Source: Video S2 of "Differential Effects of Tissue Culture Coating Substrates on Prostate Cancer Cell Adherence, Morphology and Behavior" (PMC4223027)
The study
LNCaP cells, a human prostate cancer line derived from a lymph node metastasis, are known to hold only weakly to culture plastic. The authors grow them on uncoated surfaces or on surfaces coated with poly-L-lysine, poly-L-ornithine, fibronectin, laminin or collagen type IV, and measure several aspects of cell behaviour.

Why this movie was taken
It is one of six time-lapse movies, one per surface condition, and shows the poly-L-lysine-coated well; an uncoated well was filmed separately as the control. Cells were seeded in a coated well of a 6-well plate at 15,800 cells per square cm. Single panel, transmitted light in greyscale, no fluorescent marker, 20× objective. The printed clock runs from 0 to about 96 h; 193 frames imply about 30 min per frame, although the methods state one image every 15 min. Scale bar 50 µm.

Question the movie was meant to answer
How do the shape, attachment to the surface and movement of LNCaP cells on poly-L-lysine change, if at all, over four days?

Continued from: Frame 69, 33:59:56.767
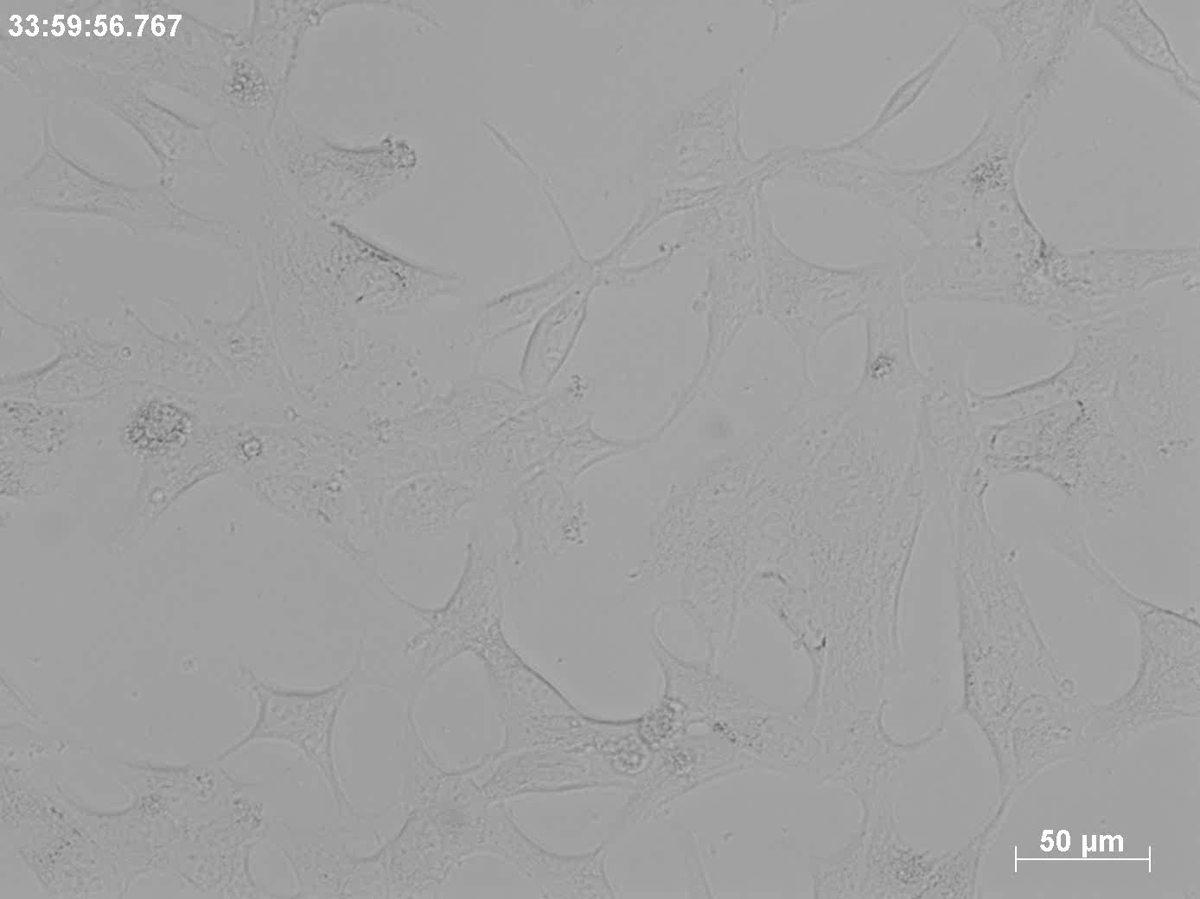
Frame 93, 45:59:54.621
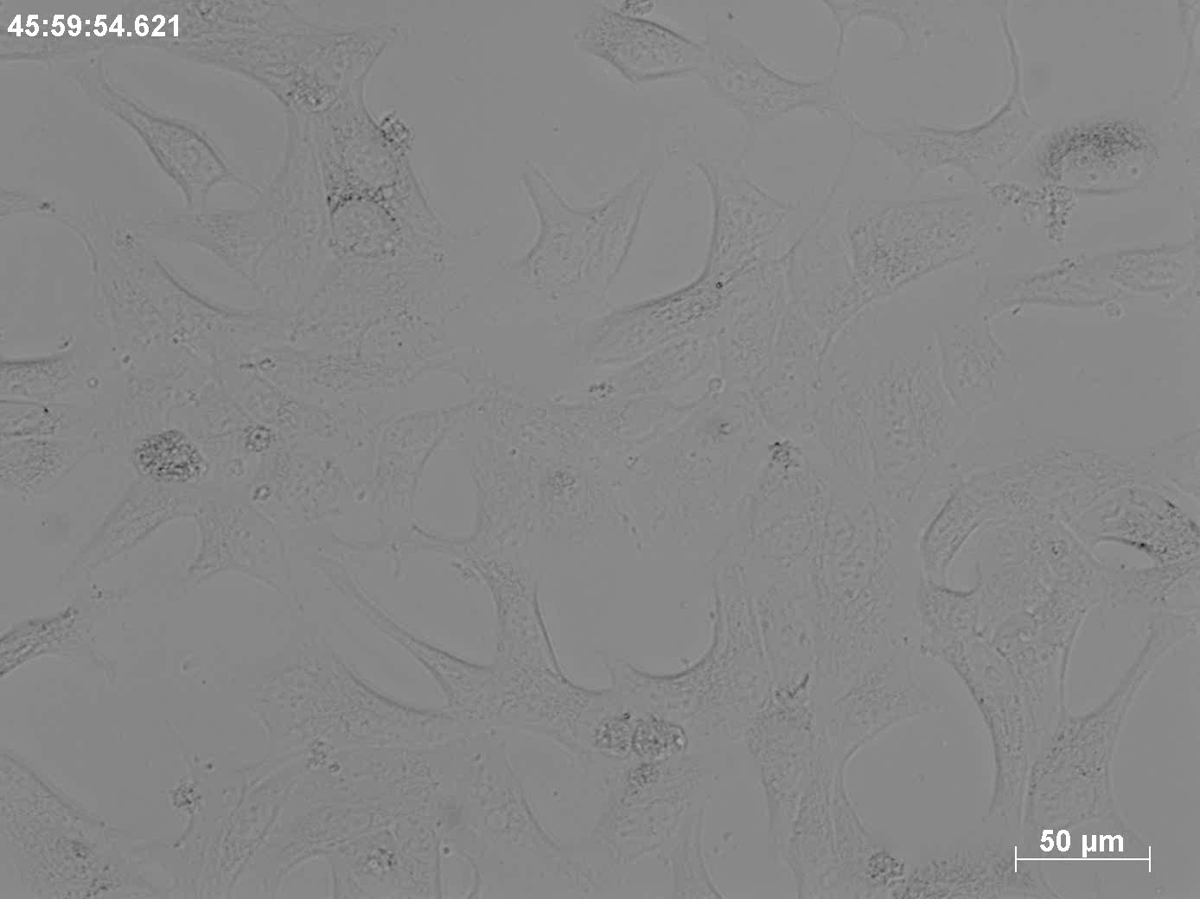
The LNCaP cells go through a burst of divisions while their network thickens, and again rounding is brief. Two spread cells at the left, one triangular and one beside the granular mass, are each a single sphere at 37.5 h and two touching spheres at 38 h; their daughters are elongating or flattening by 39.5 h. On the right, single spheres likewise become pairs at about 41 and 41.5 h, and another pair stands low in the sheet at 41 h. Focal adhesions are probably dismantled and rebuilt each time.

Two cells round up to much larger sizes, one about 37 by 41 µm at 37 h and one about 30 by 40 µm at 40 h. Each is flat half an hour later without two daughters being resolved, which might reflect high ploidy or failed division.

The star-shaped group loses its long processes and becomes broader, concave-sided cells, so its neurite-like form was reversible. Spread cells cover much of the lower-left gap, through spreading and probably added daughters.

In an upper-left cell, granules collect around a clear oval. At the upper right they form a dense cap beside a similar oval containing several nucleolus-like spots, so these are probably vesicles or lysosomes gathered next to the nucleus.

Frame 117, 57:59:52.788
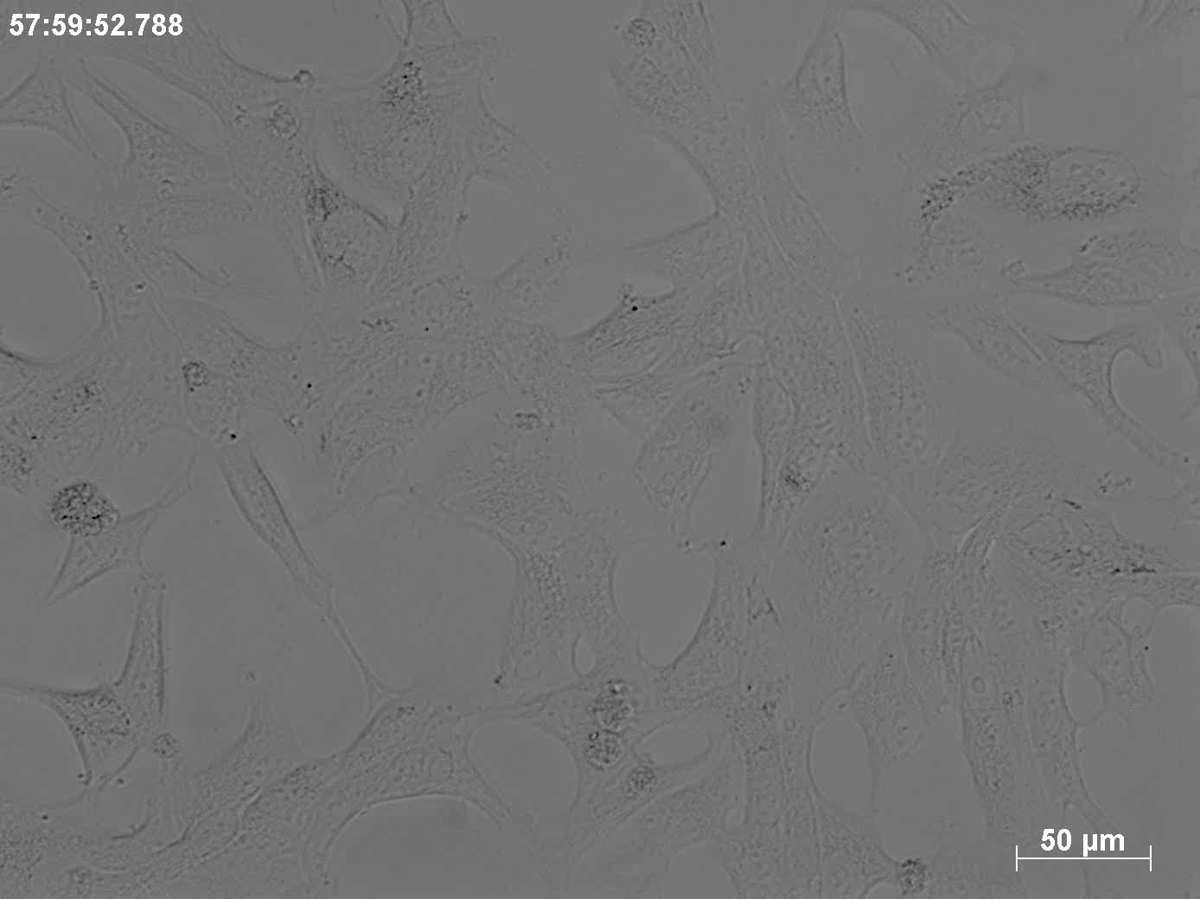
The LNCaP sheet keeps trading coverage between places as its cells pull, release and respread, and it keeps dividing. One cell near the top stays round, about 28 µm across, from 46.5 to 48.5 h, lengthens with a shallow waist at 49 h and is two flattening cells at 49.5 h. The waist is probably the start of cleavage, and this rounding lasts well beyond the usual half hour or so. Three more cells round up and become pairs at 55.5 to 56 h, all respread by about 56.5 h.

The large rounded space at the lower right is mostly filled by 58 h, while the lower-left gap widens. There a spindle cell stays stretched for about 110 µm across the opening, anchored at both ends, probably under actomyosin tension. A neighbouring cell draws into a thick spindle by 50 h, holds that shape to 54 h, and is replaced by angular, spread cells by 56 h. This slow, tailed contraction differs from mitotic rounding.

The granule-capped cell at the upper right flattens and lengthens, its spotted nucleus still clear. The compact granular mass shifts about 35 µm overall, mostly between 52 and 54 h, perhaps carried by adjacent cells.

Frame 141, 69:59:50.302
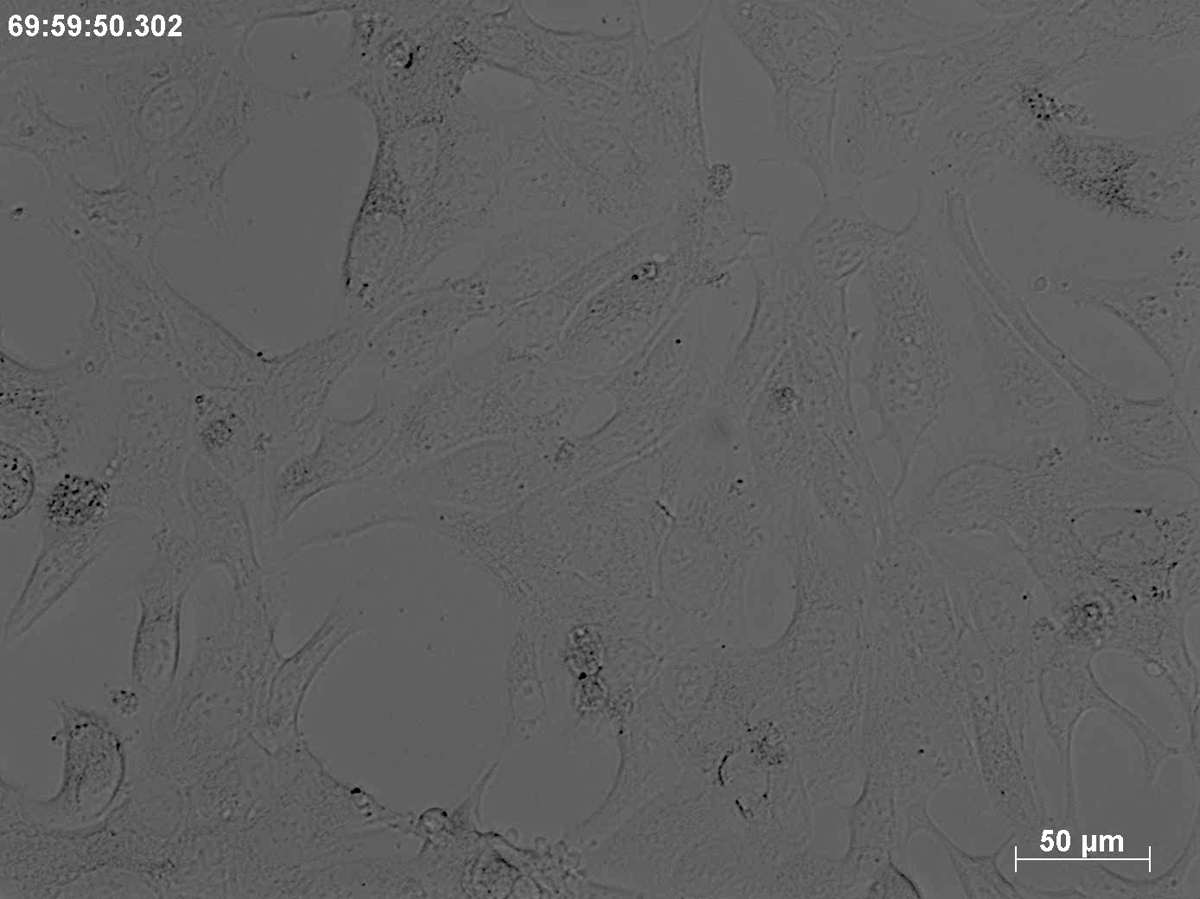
The LNCaP sheet stays joined but keeps moving its open spaces, while one cell dies and others divide within it. At the lower right a spread spindle begins blebbing and drawing in at 64 h, is a compact, refractile body by 65.5 h, and abruptly becomes a granular mass at 69 h. Blebbing, shrinkage and late rupture fit apoptosis followed by secondary necrosis.

Dividing cells differ: spheres near the top centre at 61 h and in the sheet at 68.5 h are each two flattening cells half an hour later. One sphere low in the sheet lasts from 60 to 62.5 h, shifting about 30 µm at first and blebbing, then flattens by 63 h; whether it divides is unclear.

The spindle spanning the lower-left opening lets go of its stretched shape by 60 h: its body shortens and shifts inward, trailing a thin tail. From 62 to 68 h, broad, faint cells advance from below, probably by lamellipodial crawling. Beside them a new space grows to about 75 by 90 µm, while at the upper left a crescent-shaped gap at 64 h widens quickly by 68 h, with a taut, elongated cell along its edge. Beaded material along the new gap's lower edge could be retraction or early death.

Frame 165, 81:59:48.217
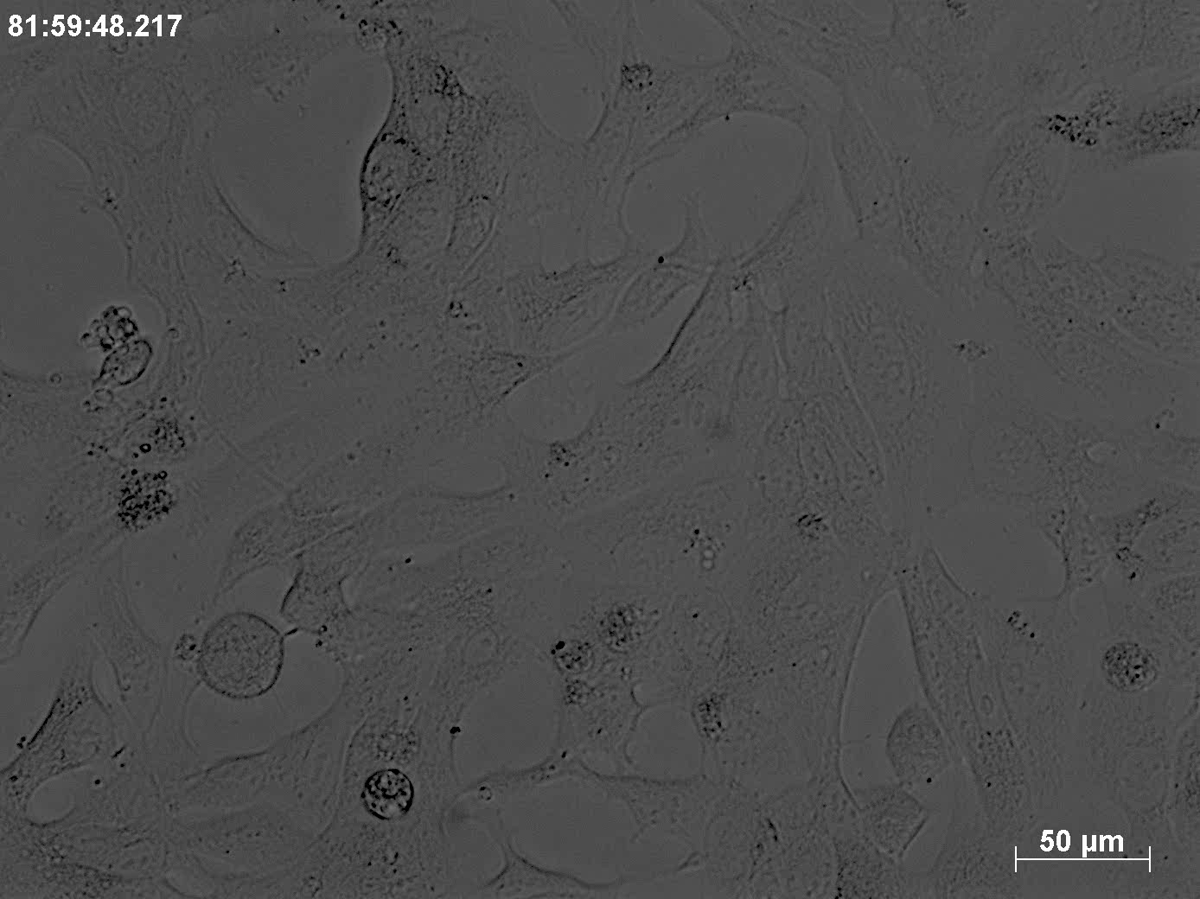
The LNCaP layer now shows both brief mitotic rounding and lasting condensation that looks like death. Three spread cells become large ovals, roughly 25 to 34 µm long, at 72 h; at 72.5 h two of them are pairs of spheres and the third seems to be two flattening cells. Single spheres at 78 and 79 h likewise become two cells half an hour later and are spread by about 80 h. At 82 h a new 31 µm sphere joins its neighbour by a thin strand, perhaps a retraction fibre or surviving contact, so poly-L-lysine still permits release; its outcome is unknown.

The beaded material below the lower-left opening follows another course. It gathers into a lumpy mass by 74 h, then a sharply outlined sphere of about 19 µm with coarse clumps by 78 h, which has not respread by 82 h. This favours early death, and a neighbour may have engulfed the remains. At the left, another cell draws in at 80.5 h and breaks into clustered blebs by 81 to 82 h beside a smooth oval body, which fits apoptosis.

Spreading cells largely fill that opening by 78 h, while a new, smooth-edged space about 65 µm wide opens near the top centre by 82 h, again suggesting tension across a connected sheet.

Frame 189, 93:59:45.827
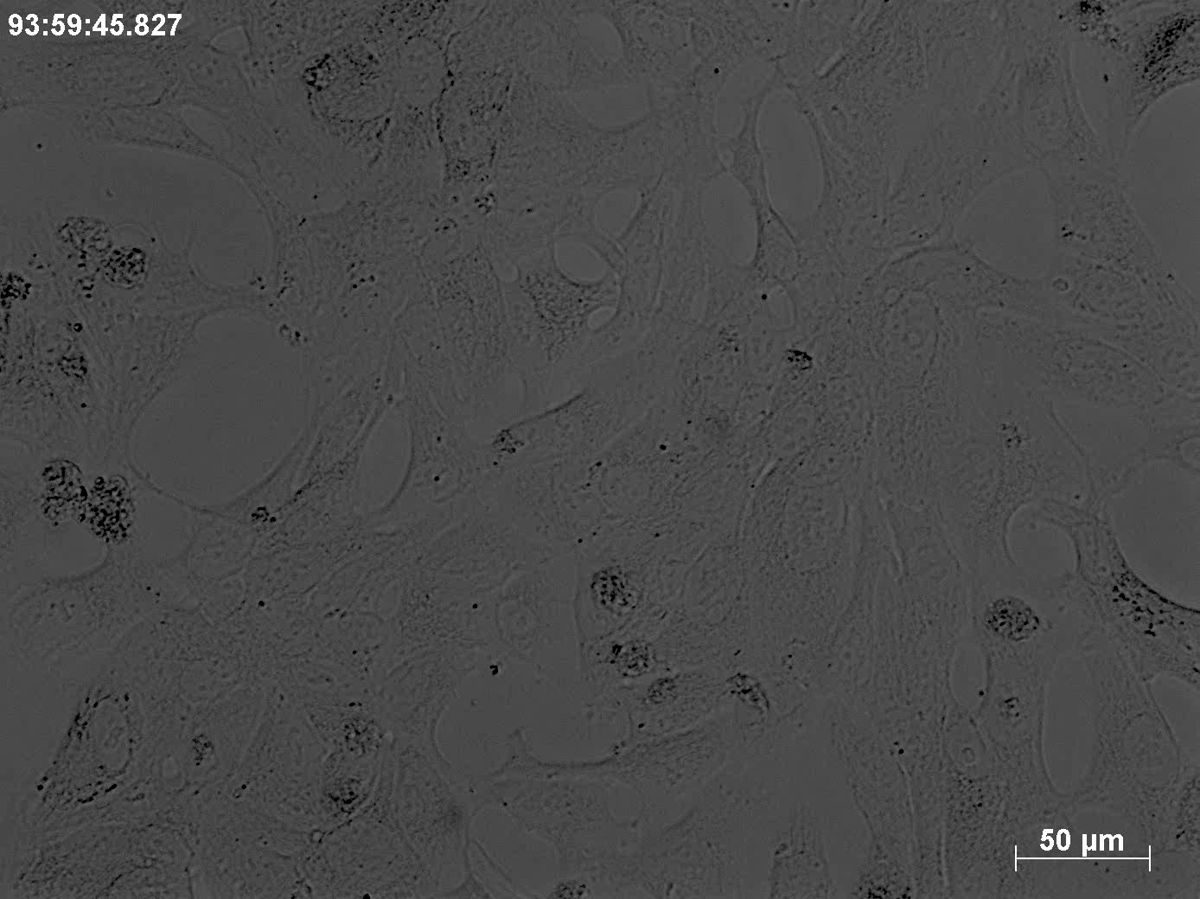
The LNCaP layer keeps renewing and remodelling itself, but some cells now follow a path to death that rounding for division does not. Beside the granular mass at the left, a spread cell draws in by 84 h and becomes a dense, tailed spindle from 86 to 90 h. It is an oval by 92 h and a second granular mass by 94 h. Actomyosin contraction probably detached it before its contents broke up, perhaps by apoptosis with secondary necrosis. The refractile pair above also turns granular by 88 h. The clumped sphere shrinks further, leaving only granules by 90 h, which strengthens the case for death; engulfment remains possible.

Two divisions are unusually slow. The large sphere seen at 82 h stays round to 87 h; at 87.5 h an oval lies beside a flattening partner, and both are flat at 88 h, so division is likely after about five hours. Another, about 27 µm across, is round from 88 to 90.5 h, is two touching spheres at 91 h and is flat by 91.5 h. Mitotic delay would explain both.

Neighbours cover the lower-left gap, while a new space above it opens to about 70 µm by 88 h, widens to about 90 µm, then narrows to about 65 µm by 94 h, its border smooth throughout.

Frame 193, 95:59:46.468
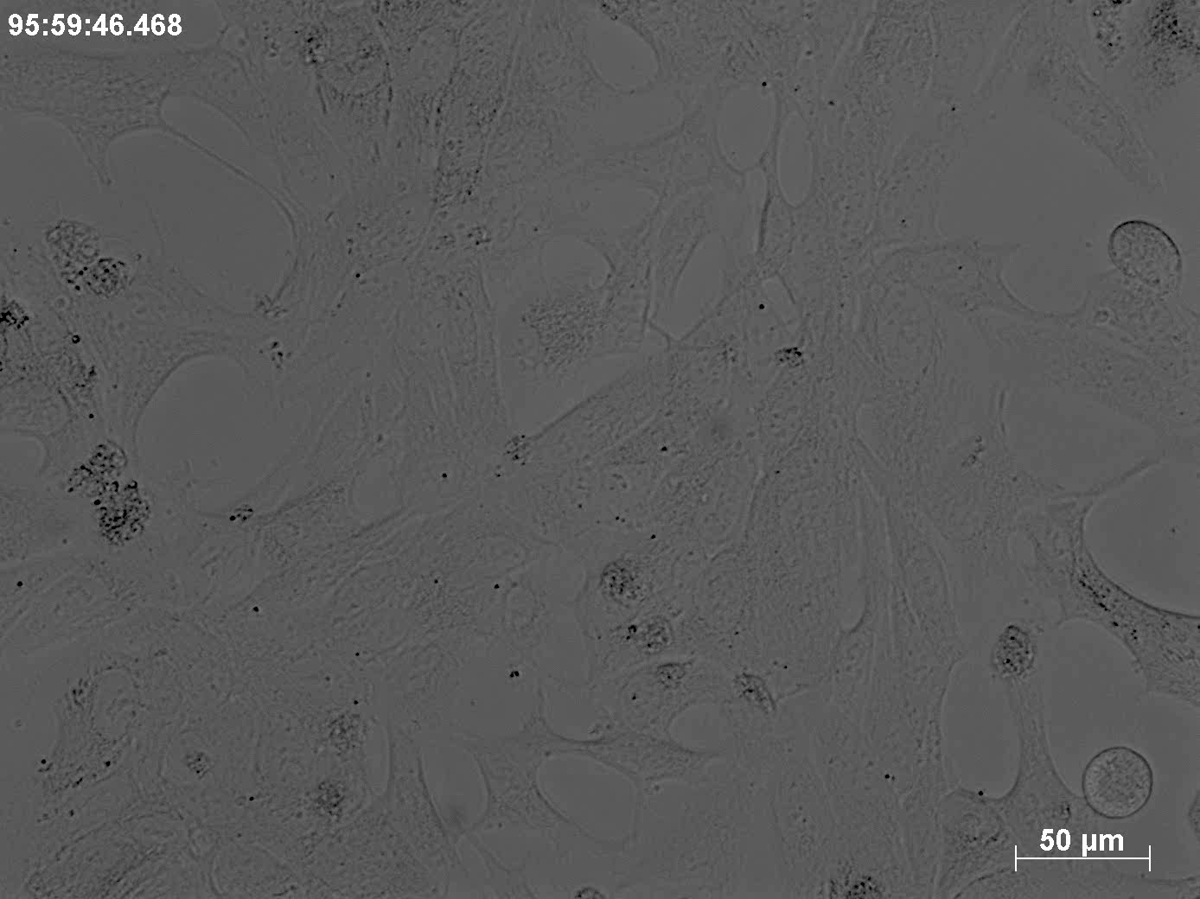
The LNCaP cells can still let go of poly-L-lysine quickly at the four-day end of the recording. At the lower right a spread cell becomes a tapered body by 95.5 h and a smooth sphere about 26 µm across by 96 h. At the upper right an oval about 29 µm long appears within that same half hour. Speed, size and smooth outline fit the mitotic rounding that preceded earlier divisions, probably through focal-adhesion disassembly and cortical stiffening, but their outcomes are not recorded. The granular masses at the left only shift and rearrange, consistent with death.

The sheet keeps remodelling in both directions. The large smooth-edged space beside those masses narrows slightly, and a lens-shaped gap next to it almost closes as bordering cells spread, though brighter illumination also softens edges. Near the centre, a space opens beside a straight cell edge, probably drawn taut by actomyosin. After four days, attachment is widespread yet still reversible, locally and at division.

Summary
LNCaP cells turn passive contact with poly-L-lysine into a connected layer whose adhesion stays reversible. At 0 h nearly all are spheres. The first spread within about 2 h, many more between 8 and 12 h, and three touching latecomers flatten only after 13.5 h. Spreading probably needs integrins bound to adsorbed serum proteins or secreted matrix, with actin protrusion and actomyosin tension shaping the cells.

By 17 h most are spindles or polygons linked by thin processes. From about 25 h they form cords and then a sheet, perhaps held by E-cadherin. Its smooth, concave-edged spaces open and close through 96 h, as cells pull in one place and spread in another.

Cells divide throughout, from 3 h to 91 h: in more than 20 clear cases one round cell is replaced by two touching or flattening cells within half an hour. Spread cells usually round up, divide and flatten again within about 1 to 2 h. One cell shrivels in the first hours; from about 64 h several more bleb or condense, turn granular and do not respread, probably dying.

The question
On poly-L-lysine, shape changes from spheres (0 h) to spindles and stars (17 h), then to broad, joined cells (34 to 96 h). Attachment becomes widespread but not permanent: cells retract, round up to divide, and two are round at 96 h. Movement is mostly stretching and local rearrangement. One loosely held cell shifts about 38 µm between 6.5 and 7.5 h, by protrusion or drift, and one spread cell moves about 16 µm between 16.5 and 17.5 h; later shifts occur largely within the sheet.

The movie answers clearly for shape and partly for movement, since tracks blur once cells join. Attachment is inferred from spreading, as no detaching force was applied. In the study's single uncoated movie, cells start more clumped, more are still round at 8.5 h, and they cover roughly 45% of the field at 17 h against roughly 60% here, but both wells approach 80% by 96 h. The coating is therefore not required for spreading; it may speed the start, but one field per well, with unequal seeding, cannot show that.

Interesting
1. The star-shaped group grew neurite-like processes of about 80 and 105 µm (17 h), then lost them by 46 h. This may be a transient response to sparse contacts rather than neuroendocrine differentiation. I am confident of the reversal, unsure of the cause. Test: vary density and follow a neuroendocrine reporter live.

2. Smooth, concave borders recur around spaces (34, 70 and 96 h), suggesting tension shared across cell contacts. I am moderately confident; uneven crawling could also open gaps. Test: cut borders by laser and measure recoil, with and without myosin inhibition or E-cadherin blockade.

3. Rounding before division varies in length and size. Most cells stay round for about half an hour to an hour, but three stayed round for roughly 2.5 h or more (46.5 to 49 h, 88 to 90.5 h, and 82 to 87 h) before becoming two, the last less clearly. Two giant cells, about 37 by 41 µm (37 h) and 30 by 40 µm (40 h), flattened without two daughters being resolved. I am confident of the delays; high ploidy, a checkpoint delay or stress from repeated imaging could explain them. Test: image labelled histone every few minutes, vary light dose and measure DNA content.

